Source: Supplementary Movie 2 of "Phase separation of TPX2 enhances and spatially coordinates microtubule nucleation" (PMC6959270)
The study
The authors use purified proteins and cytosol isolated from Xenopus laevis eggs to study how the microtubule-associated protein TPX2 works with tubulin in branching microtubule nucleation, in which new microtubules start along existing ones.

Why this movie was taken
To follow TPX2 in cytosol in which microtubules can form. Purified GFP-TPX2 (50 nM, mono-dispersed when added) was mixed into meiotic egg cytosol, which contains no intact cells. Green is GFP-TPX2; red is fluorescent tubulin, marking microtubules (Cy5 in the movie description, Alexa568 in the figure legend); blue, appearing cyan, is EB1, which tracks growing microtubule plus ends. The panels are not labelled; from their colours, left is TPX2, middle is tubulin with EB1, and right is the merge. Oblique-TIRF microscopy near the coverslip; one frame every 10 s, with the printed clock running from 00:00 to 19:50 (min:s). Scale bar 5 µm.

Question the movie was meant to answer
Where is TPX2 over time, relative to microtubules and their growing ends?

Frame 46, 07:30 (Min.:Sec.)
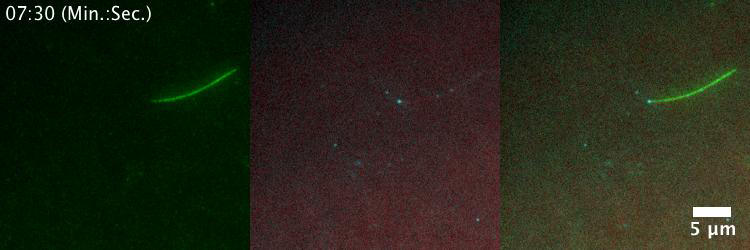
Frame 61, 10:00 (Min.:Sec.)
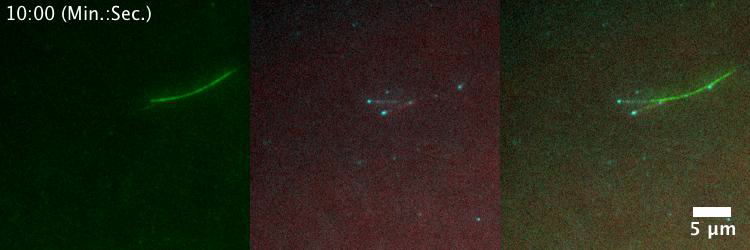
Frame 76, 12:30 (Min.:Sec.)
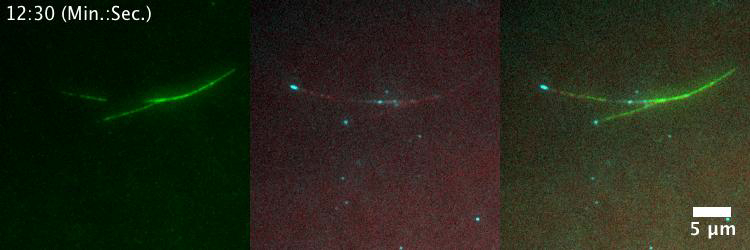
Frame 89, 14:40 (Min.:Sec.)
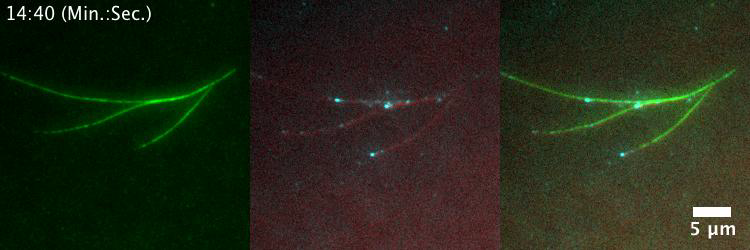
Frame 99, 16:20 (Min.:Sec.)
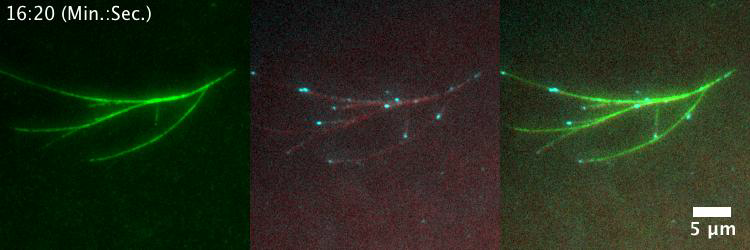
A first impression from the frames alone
A younger daughter takes up TPX2 while older mother lattice right beside it stays bare. The daughter leaves the mother at about 09:40. Faint TPX2 lies along it by 10:10 and is clear by 10:40. The mother's parallel stretch, much of it polymerised between 08:20 and 10:00, remains nearly TPX2-free until after 13:00. The two see almost the same cytosol and illumination, so bulk TPX2 depletion or lattice youth alone cannot easily explain the difference. One possibility is that TPX2 spreads onto a daughter from the coated branch base. Another is that the two lattices differ, for example in protofilament number if only the daughter was templated by a γ-tubulin ring complex. Both are guesses.

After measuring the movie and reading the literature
One microtubule stretch stays nearly free of TPX2
In one recording of frog egg cytosol, one sharply bounded stretch of about 5.4 micrometres in a growing microtubule stayed almost free of TPX2 for three to four and a half minutes and at first held extra EB1, although lattice on both sides of it took up TPX2 within about 50 seconds and a younger neighbouring branch began to do so within 10 to 30 seconds near its base.

This is one segment on one microtubule in one movie, and its cause is untested. No replicate recording, EB1 depletion or lattice structure was available.

The contrast the first reader saw is real, but it is not one between mother and daughter. A kymograph along the mother shows TPX2 following the EB1-marked plus end closely except in one internal stretch of about 5.4 µm. At all 34 positions outside it TPX2 arrives 10-50 s after the tip; at all 8 inside, 180-270 s. The independently encoded merge panel agrees. At matched age the stretch holds about 8 counts of TPX2, against 41 on younger lattice beyond it and 72 on older lattice behind it. The first daughter, 1-2 µm away, loads within 10-30 s near its base.

The stretch does not simply fill late. TPX2 stays flat until a second EB1 comet runs through, then rises at 7-11 counts per frame. The simplest reading is a second microtubule growing alongside with normal TPX2 loading; the two filaments are not resolved.

The first reader's guesses fare differently. Spreading from a coated base fails: the coated edge stood still for 11 frames. A lattice difference survives, but within one microtubule, since mother lattice on both sides of the stretch loads normally.

At matched age EB1 is about twice as high in the stretch as beside it, which suggests exclusion or a shared lattice cause. Three measurements go against EB1 as the blocker: its level falls to 16, within the flank range, by frames 68-72 while TPX2 is still 14-16; one daughter position has high EB1 and normal TPX2; and a slow-loading daughter stretch has raised EB1 at only one of five positions. Slow growth alone also fails, because a 0.9 µm/min stretch loaded normally.

What remains is an altered lattice state, made plausible by cryo-EM showing TPX2 suited to an extended lattice and EB proteins to the opposite. A surface contact is a serious rival: the stretch lies beside a static EB1 spot and hardly moves.

The paper says only that TPX2 binds the first microtubule and the growing network; Fig. 2b skips from 09:00 to 14:00. The nearest work reports slow TPX2 deposition with bare plus ends, which does not predict a bare interior with coated younger lattice beyond. I found no report of such a segment. Movies 4 and 5 cannot test it. Kymographs from the authors' other replicates would be the first check.

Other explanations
1. Daughter lattice differs from mother lattice (first reader): mother lattice both older and younger than the gap loads fast, and the daughter has a slow stretch. About 0.05. 
2. TPX2 spreads from the coated branch base (first reader): the coated edge does not move for 11 frames. For it: the near-base daughter loads before the far daughter. Against it: the far-left mother loads with the gap between it and coated lattice. About 0.05. 
3. Local surface contact: the gap lies by a static EB1 spot at (137,91) and hardly moves. For: fixed place, extra EB1. Against: the second comet's TPX2 loads there, and x 150-180 is just as still. About 0.3; not excluded, and could itself cause an altered lattice. 
4. EB1 itself blocks TPX2: fits the mother at matched age; counter-measurements on the daughter and the late fall of EB1 speak against it as sole cause. About 0.15. 
5. Height in oblique TIRF: tubulin and EB1 are not dimmer in the gap, and TPX2 is later bright there. About 0.05. 
6. Compression, display or bleaching: merge panel agrees, background about 23 counts and not clipped, neighbours brighten. About 0.02. 
7. Generally slow TPX2 binding (PMC6519983): does not predict a bare interior with coated younger lattice beyond. About 0.05. 
Rivals overlap, so these do not sum to one.

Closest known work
Nearest: PMC6519983 (opened). In egg extract GFP-TPX2 binds slowly, plus ends are mostly bare and older lattice is richer. Same: delay behind the tip. Left as new: a bare interior segment with younger, coated lattice beyond it on the same microtubule. 
PMC5679754 (opened): TPX2 favours the extended lattice, tolerates 13 or 14 protofilaments, binds at a location similar to EB1; EBs act oppositely on the lattice and prefer 13. A possible reason; cryo-EM only, no segments along a live microtubule. 
PMC8284659 (opened): Tau outcompetes EB1 on axonal lattice; another MAP, and no bare segment in the passages returned. 
PMC6742484 (opened): EB1 favours disrupted or open lattice; no TPX2 in the passages returned. 
PMC10284871 (opened): TPX2 C-terminus at the intersection of four tubulin dimers; no EB1 test in the passages returned. 
PMC13229199, PMC8713758, PMC3260198 (abstracts only): GTP islands and lattice changes within a microtubule; TPX2 not mentioned there.

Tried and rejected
The automatic ridge trace in a check jumped onto a daughter and was discarded; control points from a check replaced it. Slow growth as sufficient cause: rejected. Spreading from the branch base: rejected by the fixed edge. Macroblock artefact: suspected because some daughter ends sit near x=96, but the merge panel agrees. Rank correlation of EB1 with TPX2 over the mother (rho -0.46): driven by the gap, not used. The daughter's slow stretch as a second EB1-rich case: withdrawn, since only one of five positions there is raised in EB1, tubulin is raised at that position too (33), and the daughter swings sideways at frames 72-76 with signal lost at frame 75, which can lengthen measured delays. EB1 exclusion as the main cause: lowered after setting the daughter and the late gap values beside it.

